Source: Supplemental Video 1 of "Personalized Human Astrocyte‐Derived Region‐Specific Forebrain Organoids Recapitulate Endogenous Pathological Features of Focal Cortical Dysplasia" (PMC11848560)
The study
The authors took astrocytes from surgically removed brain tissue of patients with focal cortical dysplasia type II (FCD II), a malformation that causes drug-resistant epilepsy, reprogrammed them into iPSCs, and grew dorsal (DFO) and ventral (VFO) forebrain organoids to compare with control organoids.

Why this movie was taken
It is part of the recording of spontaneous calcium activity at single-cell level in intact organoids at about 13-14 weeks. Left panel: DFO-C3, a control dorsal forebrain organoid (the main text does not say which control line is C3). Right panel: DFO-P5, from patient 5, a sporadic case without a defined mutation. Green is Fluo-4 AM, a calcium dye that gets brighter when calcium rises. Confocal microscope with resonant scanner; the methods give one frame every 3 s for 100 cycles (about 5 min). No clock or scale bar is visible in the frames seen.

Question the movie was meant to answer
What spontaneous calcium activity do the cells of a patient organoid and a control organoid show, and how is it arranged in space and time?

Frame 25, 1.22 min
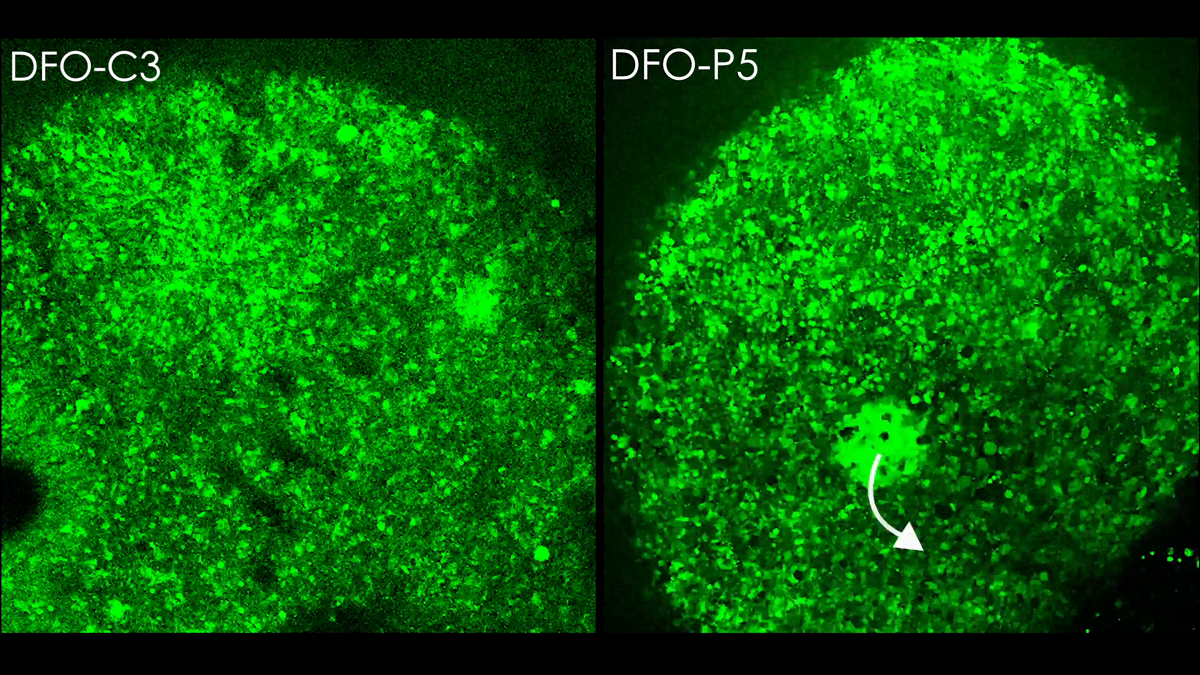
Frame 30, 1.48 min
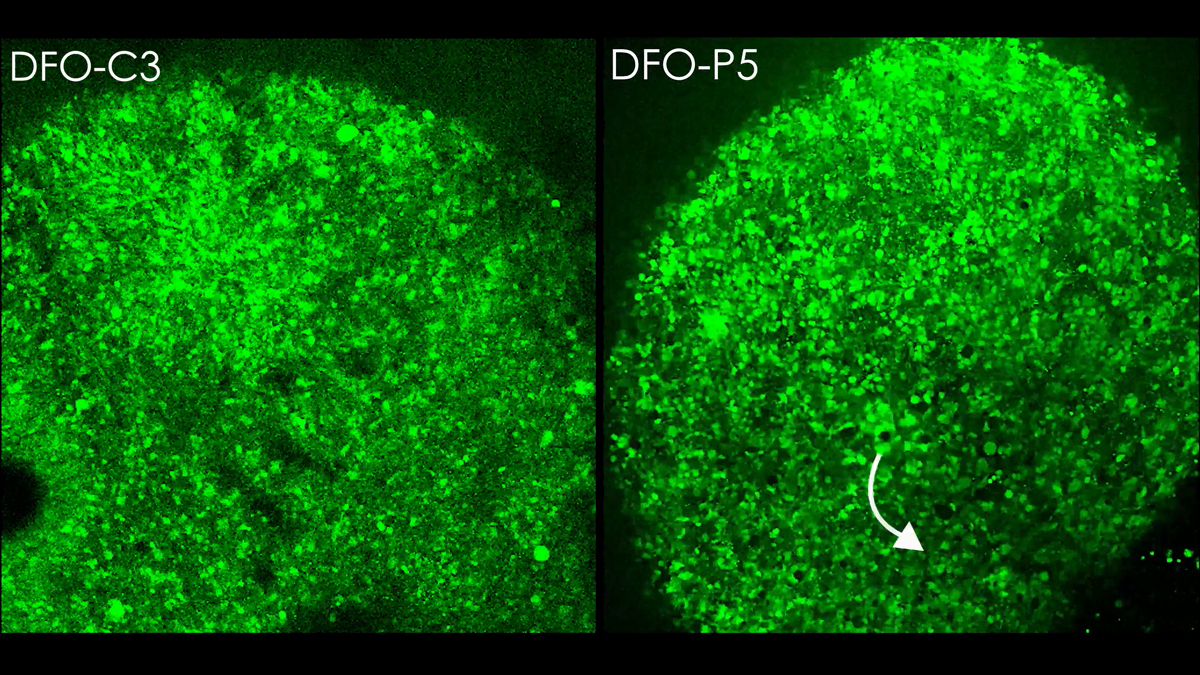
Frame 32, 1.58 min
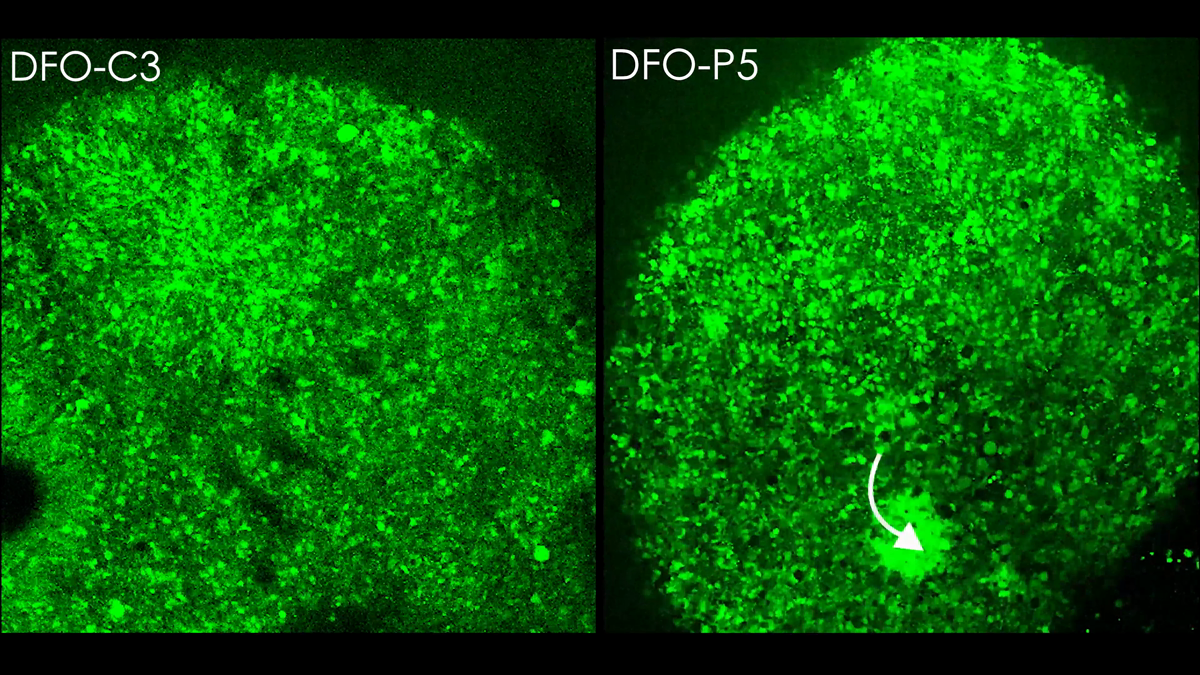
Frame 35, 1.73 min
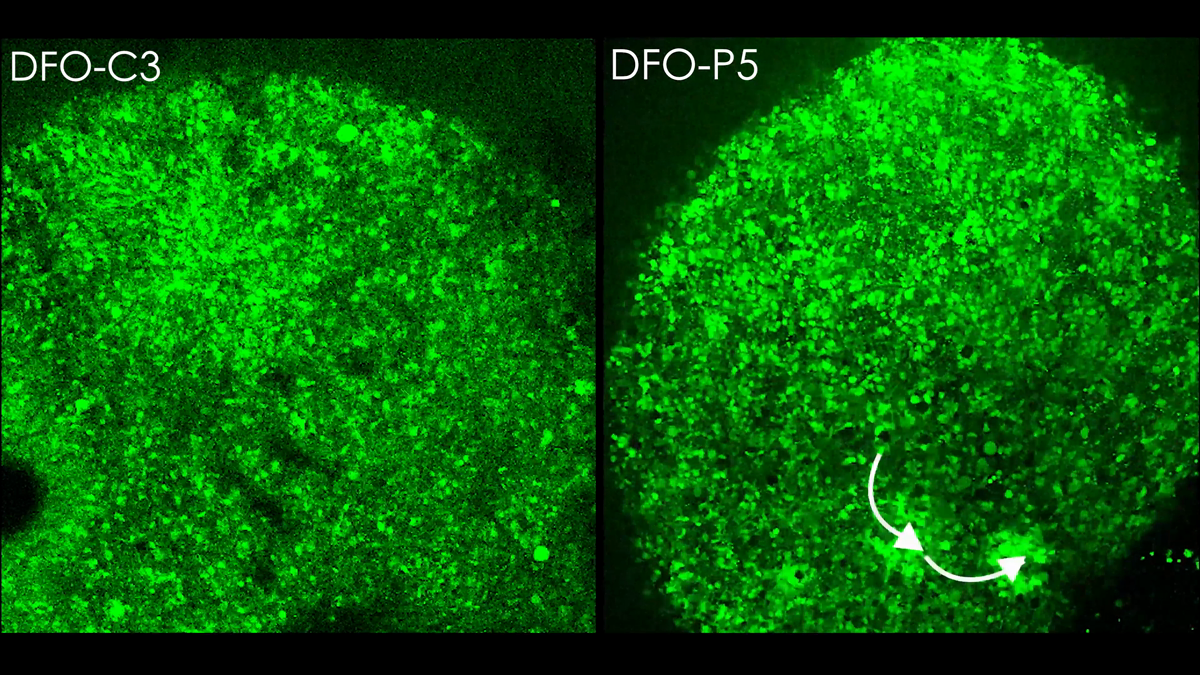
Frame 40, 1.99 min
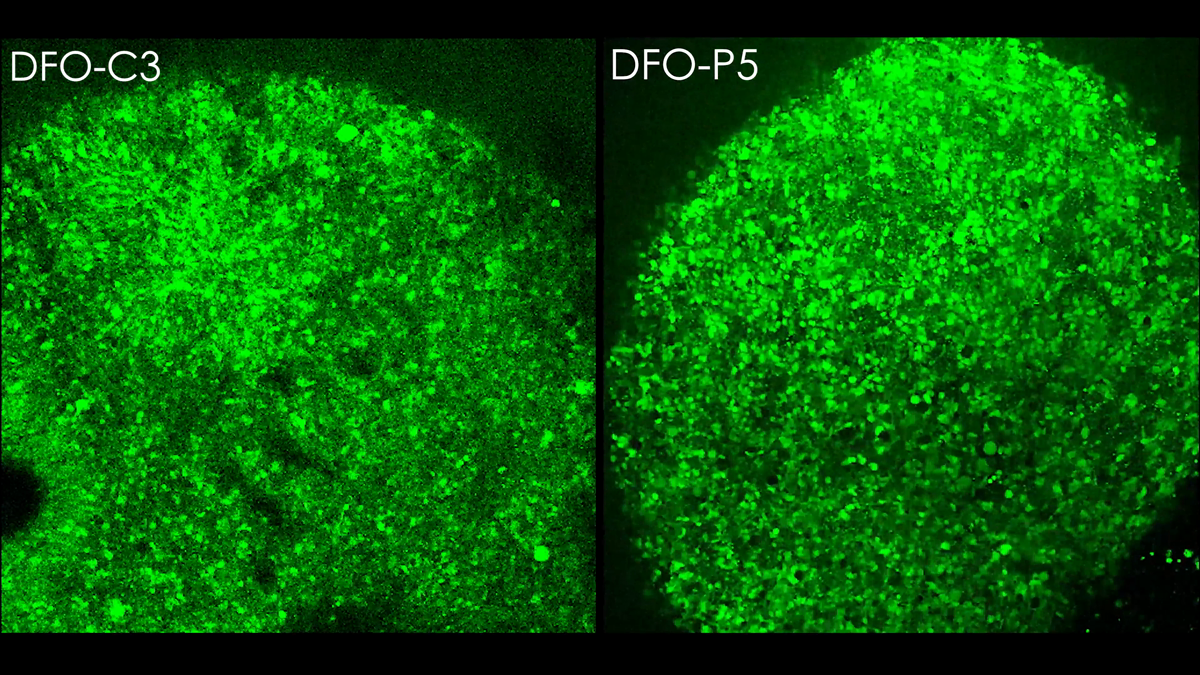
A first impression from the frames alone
The reused territory may act as a hub, with a different neighbouring site following each activation. Seen in the frames: this territory is active three times. It fires fully at 1.22 min, partly and faintly at about 2.3-2.4 min, and fully at 3.3-3.4 min. Each time a compact patch then ignites nearby, but at a different place: the end of the first arrow (1.58 min), a site on the adjacent flank (2.40 min), and the tissue next to it (3.83 min). The followers lie in successive sectors around the hub, and none repeats the previous one. Inference: a coupled group could release a slow signal (ATP, or processes outside the plane), and the next patch would arise in whichever neighbour is not refractory. Against this, the delays differ (about 20-30 s twice, only 3-6 s once), no front crosses between sites, and another group rose before the tip of the first arrow. With about 20 patches in 5 min, three coincidences could be chance. The notes describe pairs of sites but not this rotation around one hub.

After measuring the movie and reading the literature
One spot, three different neighbours following it
In one patient-derived brain organoid a single spot lit up with calcium three times, and each time (3 of 3) a different neighbouring spot lit up within half a minute, which is somewhat more often than chance predicts, but three events in one recording cannot show that the spot causes it.

What cannot be tested here comes first: whether the hub causes its followers. That needs long volumetric recording and blockers.

In the patient dorsal organoid, compact groups of cells light up together, spread a little and fade. One group beside a round dark profile does so three times. The first and third episodes cover nearly the same ground (87%) and share fine pattern (r=0.72); the second, weaker one lies inside both. Tissue motion is negligible, so this is reuse of one territory, from slightly different seed points.

After 3 of 3 episodes a patch appears nearby, each time elsewhere: below at about 21 s, below-left at about 6 s, left at about 27-30 s. None appeared nearby in the 30 s before. Two corrections: the third patch shares 31% of the hub's ground, and most testable shared pixels brightened in both events about 24 s apart; and the patch at the tip of the authors' second arrow was seeded one frame before the first follower.

Is it chance? The measurements disagree. Across all neighbouring pairs there are 8 successions where chance gives 9.4, and only 8 of 31 events are followed. That test misses weak coupling. At this site, however, the succession survives correction for distance, window and the two reused sites, p=0.012 or 0.028 by two nulls. A first, laxer site test had suggested otherwise; it had merged separate patches and I withdraw it. The result still rests on three events, was selected by eye, needs a window of at least 27 s, and falls to p=0.09 without the overlapping third patch. The ventral patient organoid, the only other comparable movie, does not repeat it: 2 of 8 activations followed. The dorsal control has too few events.

Mechanism is untested. No front crosses to the first two patches, and the shortest delay follows the weakest activation, which does not suit simple diffusion. Choice of a non-refractory neighbour is contradicted at the third patch, unless blur from other depths mimics refiring (inference). The orderly rotation carries no information, since three directions always form one.

The source paper already claims cluster-to-cluster triggering, arrows two of the three pairs and plots one in Figure 4L. What remains is the shared source with changing followers, an association in one organoid worth testing. Wave mosaics in retina and ATP-linked glial waves are established neighbours.

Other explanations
1. Local coupling through cells or fibres outside the optical plane (about 25%). For: 3 of 3, corrected p 0.012-0.028; one plane, 3 s frames, no visible front to A or B. Against: no all-pairs excess. Untested.
2. Hub releases a diffusible signal such as ATP, igniting a non-refractory neighbour (about 20%). For: same association; ATP-linked glial waves run at about 10 um/s. Against: delays do not scale with gap or hub size (B comes after about 6 s from the weakest activation and farthest gap); the refractory clause fails at C, where shared tissue that fired at f67-68 rose again at f75, unless blur from other depths mimics this.
3. Artefact (under 5%): drift, arrow overlay, saturation. Shifts are small, arrow pixels were masked, control panel shows no such chain.
The rotation is no evidence for any of these: three different directions always form one rotation (inference).

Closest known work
PMC11848560 (opened), nearest: same movie, claims cluster-to-cluster triggering and arrows 2 of the 3 pairs. Left as new: the third pair, one shared source, a different follower each time, and a chance test.
PMC2098868 (opened): retinal wave model, activity-dependent refractoriness, non-repeating borders; differs in moving fronts and random starts.
PMC5640625 (opened): evoked astrocyte waves, gap junctions near, ATP far, about 23 and 9 um/s; differs as continuous evoked waves in culture.
PMC3199278 (opened): ATP-evoked round astrocyte waves at about 10 um/s in slices; evoked, no hub.
PMC4701926 (opened): laser-evoked, ATP-receptor-sensitive waves in embryonic cortex; evoked.
PMC9247335 (listing only, not opened): spontaneous calcium-wave avalanches in human astrocyte cultures.

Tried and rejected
Drift and splice check: none large. Low-threshold event list merged hub and A and held edge jitter, so a higher threshold was used. Search for a front to A or B: none. Reverse-time control: 0 of 3 within 120 px, 1 of 3 within 150 px. All-pairs permutation in P5, VFO-P4 and VFO-C3: no excess. Max-over-site test of a check replaced because sites were merged; stricter version in checks favours the hub. At 150 px hub p rises to 0.04-0.17 for 9-15 frames by permutation; at 80 px it is 0.07-0.15 for 10 or more frames.

